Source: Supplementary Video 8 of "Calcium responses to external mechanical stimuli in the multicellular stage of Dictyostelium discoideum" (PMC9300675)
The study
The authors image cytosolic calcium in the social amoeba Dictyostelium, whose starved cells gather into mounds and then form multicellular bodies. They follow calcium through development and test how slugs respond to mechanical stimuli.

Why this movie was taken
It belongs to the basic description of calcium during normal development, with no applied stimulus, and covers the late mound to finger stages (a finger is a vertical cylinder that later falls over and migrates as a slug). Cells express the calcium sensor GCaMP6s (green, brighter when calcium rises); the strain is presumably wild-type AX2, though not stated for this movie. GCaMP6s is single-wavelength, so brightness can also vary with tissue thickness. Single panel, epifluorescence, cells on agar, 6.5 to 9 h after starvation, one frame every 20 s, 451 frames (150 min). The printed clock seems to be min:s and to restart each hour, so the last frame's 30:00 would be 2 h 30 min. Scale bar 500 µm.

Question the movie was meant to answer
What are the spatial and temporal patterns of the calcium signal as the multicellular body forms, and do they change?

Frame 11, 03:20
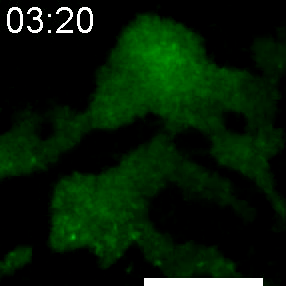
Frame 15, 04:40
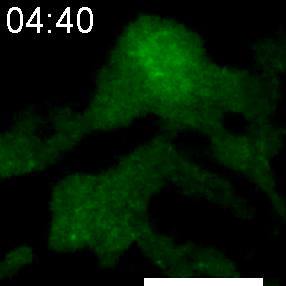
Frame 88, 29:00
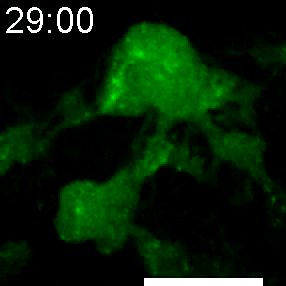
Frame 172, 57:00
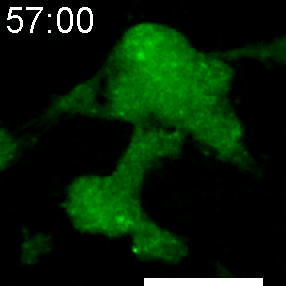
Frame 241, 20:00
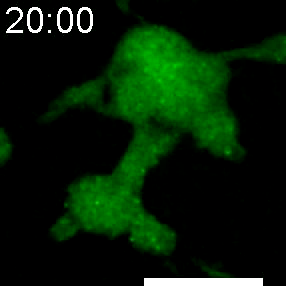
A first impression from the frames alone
Calcium waves speed up about fivefold while their period stays near 4-5 min. Seen: early fronts are narrow rings moving at about 50-85 um/min. Near 50-60 min they are broad patches (about 150 um/min), and after 1 h 13 min the tissue fires almost together (about 280-300 um/min). On the kymograph, streaks are slanted before about frame 100 and nearly vertical later, while their spacing stays roughly similar. Established: in simple excitable media speed is tied to period, and my general recollection is that Dictyostelium aggregation waves tend to slow as their period shortens. Speeding up at constant period would therefore mean the medium itself changes. Inference: denser contacts, better relay, or conversion from relay to near-synchronous local oscillators (phase waves). The very slow early fronts are unusual too if fast cAMP relay carries them.

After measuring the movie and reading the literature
Calcium waves accelerate before fading in one aggregate
In all four measured regions of one connected slime-mould aggregate, slow calcium waves (about 60-100 µm/min) sped up roughly three- to five-fold at similar spacing in time and then died out; whether other aggregates do the same is not established.

Starved Dictyostelium cells relay a cAMP signal, and calcium rises with each pulse. As the aggregate becomes a multicellular body these waves stop. This movie shows the tissue just before that.

Limits first. This is one aggregate. No other movie follows the change at adequate sampling. In Movie 3, seen every 2 min, one of six neighbours clearly shows the late broad flash, three weakly and two not. Late speeds lie near the limit of 20 s sampling: at 40 s they cannot be resolved, and my synthetic control used longer pulses than the real ones.

Within the aggregate the first reader's observation holds. In four of four connected regions, early waves creep at about 60-100 µm/min as thin rings, reach about 130-180 by frames 190-209, and later fit at about 280-440. Kymographs show the same slanted-to-upright change; by eye the late crossing is about 260-300. I put the rise at three- to five-fold. It is uneven, with some fast early waves and slower estimates as the signal fades.

The period mostly stays at 4-5.3 min but is not fixed. Comparing pulses after a 4-5.3 min interval, speed still rises in four of four regions, from 74-88 to 274-369. However, the final jump coincides with a lengthening interval, and late waves after longer intervals read somewhat faster, so recovery time may help.

Thickening explains little in upper mass and bridge, where resting brightness is nearly flat; in the right arm brightness does rise. A slow wave passing through depth should lengthen the pulse at each point, but it shortens from 43 to 35 s. There is no depth-resolved measurement.

A changed medium, as the first reader inferred, is therefore the likeliest reading, at about 55%. Why it changes is untested. Denser packing is not supported where I could judge. Near-synchronous oscillators remain open: late on, upper and lower masses peak within about a minute of each other and the bridge follows, whereas earlier waves ran through it. That cAMP relay carries the late waves is inferred from the authors' work.

The paper reports periods and disappearance, not speed. The nearest published work describes waves slowing in aggregation; another gives about 200 µm/min in slugs, so some recovery of speed was to be expected. What may be new is its course within one aggregate; older optical-density studies were not accessible. Sampling several mounds every 2-5 s, with a barrier cut, would decide.

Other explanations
1. Phase waves between near-synchronous local oscillators (about 25%). For: late on, upper and lower masses peak close together (237/237, 251/253, 265/266, 278/279) and the bridge follows, where earlier waves ran through it. Against: late waves still spread outward from a core. Not tested; not excluded.

2. Depth or projection (about 10% as main cause). For: top-to-bottom waves in tight mounds are reported (PMC6345914), and relief already appears in transmitted light around 7h44-7h52, when fast waves run. Against: bridge and arm also speed up; marked darkening comes later, 7h72-88 min; pulses shorten rather than lengthen. No depth data.

3. Longer recovery time alone (about 5%). The late interval lengthens in the expected direction, but early waves at the same 4-5.3 min ran at 74-88. It may contribute.

4. Sampling artefact or flicker (about 5%). Background at late wave frames stays within about 1 SD, and only parts of the tissue light up. Coarse sampling may distort the late number; the rise to 150-180, well inside the resolved range, does not depend on it.

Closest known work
Nearest opened: PMC10027319 (passages). In aggregation, cAMP waves become more frequent, slower and thinner at constant pulse duration, and this is read as an excitability change tied to period. Same: speed and width change together. Differs: opposite direction, earlier stage, period-linked.

PMC6478855 (opened, passages and mound/slug sections): slug cAMP waves about 200 µm/min, 4-5 min in new slugs; complex dynamics at the mound transition; period long, short, then long. So fast waves after the mound are already known. Differs: no speed followed through one aggregate in the parts read; it also finds waves persisting in slugs.

PMC6345914 (opened, passages): periods 5.62, 2.47, 4.70 min; rotational waves in loose mounds, top-to-bottom in tight mounds; oscillations lost in single cells at elongation. No speed in the passages returned.

PMC9300675 is the source. PMC4938087 and PMC6408547 were seen in search only. Older optical-density studies of mounds were not accessible and may hold stage-by-stage speeds.

What is left as new: the time course of acceleration within one aggregate, at matched interval, before calcium waves stop.

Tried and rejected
Period as sole cause: rejected on matched intervals, though it may contribute. Thickness from resting brightness: flat in upper mass and bridge, not in right arm. Duplication and saturation: none relevant. Flicker: background within about 1 SD. Movie 4 as early reference: my run assumed 10 s frames and a 50 µm bar and gave 34 µm/min; the clock shows 15 s and Supplementary Fig. 1b states 500 µm, implying about 230, used only as a hint. Movie 2 ends at 4h29 as decoded. Lower-core value 2082 at frame 243 is unresolved and ignored. Not run: a synthetic control with 35 s pulses; an independent timing method for late waves.

